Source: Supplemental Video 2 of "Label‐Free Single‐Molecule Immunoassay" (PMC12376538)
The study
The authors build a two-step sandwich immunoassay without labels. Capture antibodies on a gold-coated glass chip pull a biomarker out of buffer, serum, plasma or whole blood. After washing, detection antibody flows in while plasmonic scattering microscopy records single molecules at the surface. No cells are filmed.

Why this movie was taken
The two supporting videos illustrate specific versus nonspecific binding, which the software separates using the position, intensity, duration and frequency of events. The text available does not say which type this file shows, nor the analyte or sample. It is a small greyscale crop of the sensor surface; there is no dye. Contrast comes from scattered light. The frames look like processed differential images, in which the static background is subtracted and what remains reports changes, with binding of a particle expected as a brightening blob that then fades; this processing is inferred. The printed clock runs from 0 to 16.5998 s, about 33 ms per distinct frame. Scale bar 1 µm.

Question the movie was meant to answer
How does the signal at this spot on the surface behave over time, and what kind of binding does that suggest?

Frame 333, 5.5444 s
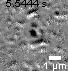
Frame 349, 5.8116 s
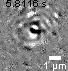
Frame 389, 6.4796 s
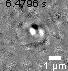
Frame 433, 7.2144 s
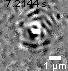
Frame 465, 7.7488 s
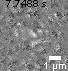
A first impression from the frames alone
The site enters a ringed altered state and leaves it about 1.3 s later by a near-exact inverse step. Seen: a ringed differential pattern swells and fades near 6.05 s, and its near negative does so near 7.4 s. The gap is about three times the inferred 0.43 s averaging window, so the second is not a subtraction echo of the first. Fixed features above the site and toward its far upper side also change with mostly one sign and reverse between episodes, while the surface below the site stays quiet. The field-wide shift at 3.29 s instead gave paired contrast everywhere and no rings. Inference: this was a local two-state switch and not ordinary chip drift. A strong scatterer may have changed height or contact and returned, or a larger particle may have passed through the sensing field and left. It is the best candidate for a real dwell time in this movie.

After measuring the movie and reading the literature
A restless spot visibly changes, then reverts
Once in a 16.6-second recording, the surface around a flickering spot on a protein-sensing gold chip abruptly took on a large ringed light pattern and lost it about 1.35 seconds later; a particle touching and leaving, or one already there shifting and shifting back, would both explain it.

Two decisive tests cannot be run: the raw uncropped field and unclipped values at the core are not supplied. The claim is therefore about one local optical switch, one pair in one of two movies, and not about its cause.

The movie shows a patch of antibody-coated gold with a spot that flickers throughout. Its busiest pixel brightens 10 times and darkens 9 times in 16.6 s; the companion movie's busiest has 4 steps at the same threshold. The paper says nonspecific binding hits the same place repeatedly, so this is probably its nonspecific example (inferred), although at a lower threshold an edge pixel of the companion has 16 steps.

Near 6.05 s a ringed pattern swells and fades; near 7.4 s its negative does so. Each frame is one 25-frame average minus the preceding one, so a sudden lasting change should look like a triangle. A template made from entry alone finds exit at -8.9 SD, and one made from exit finds entry at -11.4 SD, against at most 3.5 elsewhere. Two sudden steps fit the surround with R2 0.95-0.96 and a dwell of 1.33-1.37 s. Summed up, the surround sits at -454 before, 1772 during and -348 after, each with scatter near 200. The first reader's plateau test is passed for the surround. The core is too restless and clipped to judge.

The change is local within the crop. Contrast above the spot more than doubles while the area below stays within 11% of normal; a field-wide disturbance at 4.18 s raised all areas about equally. The companion movie has reversible field-wide patterns but no such event.

Whether the flickering spot itself switched is open. With all pixels the change is centred on it; without clipped pixels the peak lies about 1 µm above, and ring centres disagree. The spot flickered normally during the dwell, but ordinary windows vary so much (34-59) that this test has little power. I put a visiting larger particle at about 45%, a resident particle changing contact or height at 35%, a close pass at 10% and a patchy optical disturbance at 8%. The first reader's 'two-state switch' is right for the light, not shown for the site.

I opened all figures and nearly all supplementary text; none describes the episode. The nearest known result is a 'dancing' IgM alternating between stable and rapid contact. What remains new is one clean dwell with rings on gold, of unknown particle and sample: a new example of a known kind. Raw recordings, searched for repeats, would settle it.

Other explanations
1. Resident scatterer with two contact or height states (about 35%). For: usual flicker peak lies inside the pattern; alternation between bound and repeated-hitting modes is known (PMC9051210). Against: co-location fails when clipped pixels are left out; no second switch in 16.6 s.
2. Larger particle passing close without contact (about 10%). For: complete return to baseline. Against: abrupt edges and a level plateau; a freely moving particle should change pattern over 1.35 s.
3. Optical disturbance: focus, drift or patchy illumination (about 8%). For: field-wide reversible disturbances occur in both movies. Against: below stays at 1.06-1.11x while top is 2.2x; median level 2.0 versus 1.0. The uncropped field is not available, so a patchy one stays possible.
4. Subtraction echo, splice or chance (about 2%). Against: an echo ends within about 0.85 s and the gap is 1.35 s; frames are distinct; cross-template values are -8.9 and -11.4 SD versus at most 3.5 elsewhere.

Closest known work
PMC9051210 (opened, passages), Nat Commun 2022, is nearest: an IgM on an anti-IgM surface alternates between staying bound and rapid binding-unbinding ('dancing') at one site, and non-cognate proteins appear only transiently. Same: transient and repeated contact, mode change at one place. Differs: glass not gold, known protein, no ringed on-off switch in the passages read. What is left as new is one ringed on-off pair with a 1.35 s dwell on gold.
PMC9645376 (opened, passages), Chem Sci 2022: plasmonic scattering of exosomes and beads, integrated and differential. Same optics and strong particles; the passages read show binding, no ringed on-off pair.
PMC11884610 (opened, passages), Adv Sci 2025: nanoparticle collisions in plasmonic microscopy; different optics, no matching passage seen.
PMC9523780, PMC9953993, PMC12875028: search results only, not opened.
PMC12376538 (source): opened.

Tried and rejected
Co-location of the episode with the flickering spot: (22,35) with all pixels, but (9,35) without clipped pixels; not kept as a claim.
Unchanged core flicker in the dwell as evidence for a second particle: withdrawn, ordinary range 34-59.
'11 brightening and 11 darkening steps at one pixel': corrected; those maxima came from different pixels. The busiest pixel has 10 and 9, two of which belong to the episode.
Robust SD of 9-10 from a template made from both episodes: replaced by the cross-template test.
Ring centre and defocus model: best centre explains 19% of ring variance; no clean plasmon-tail parabola.
Core plateau: not readable, flicker and clipping. First step fit left amplitudes at their start; replaced by a check. A control spot trace in a check failed and was redone in a check. Particle mass: not recoverable from display values.

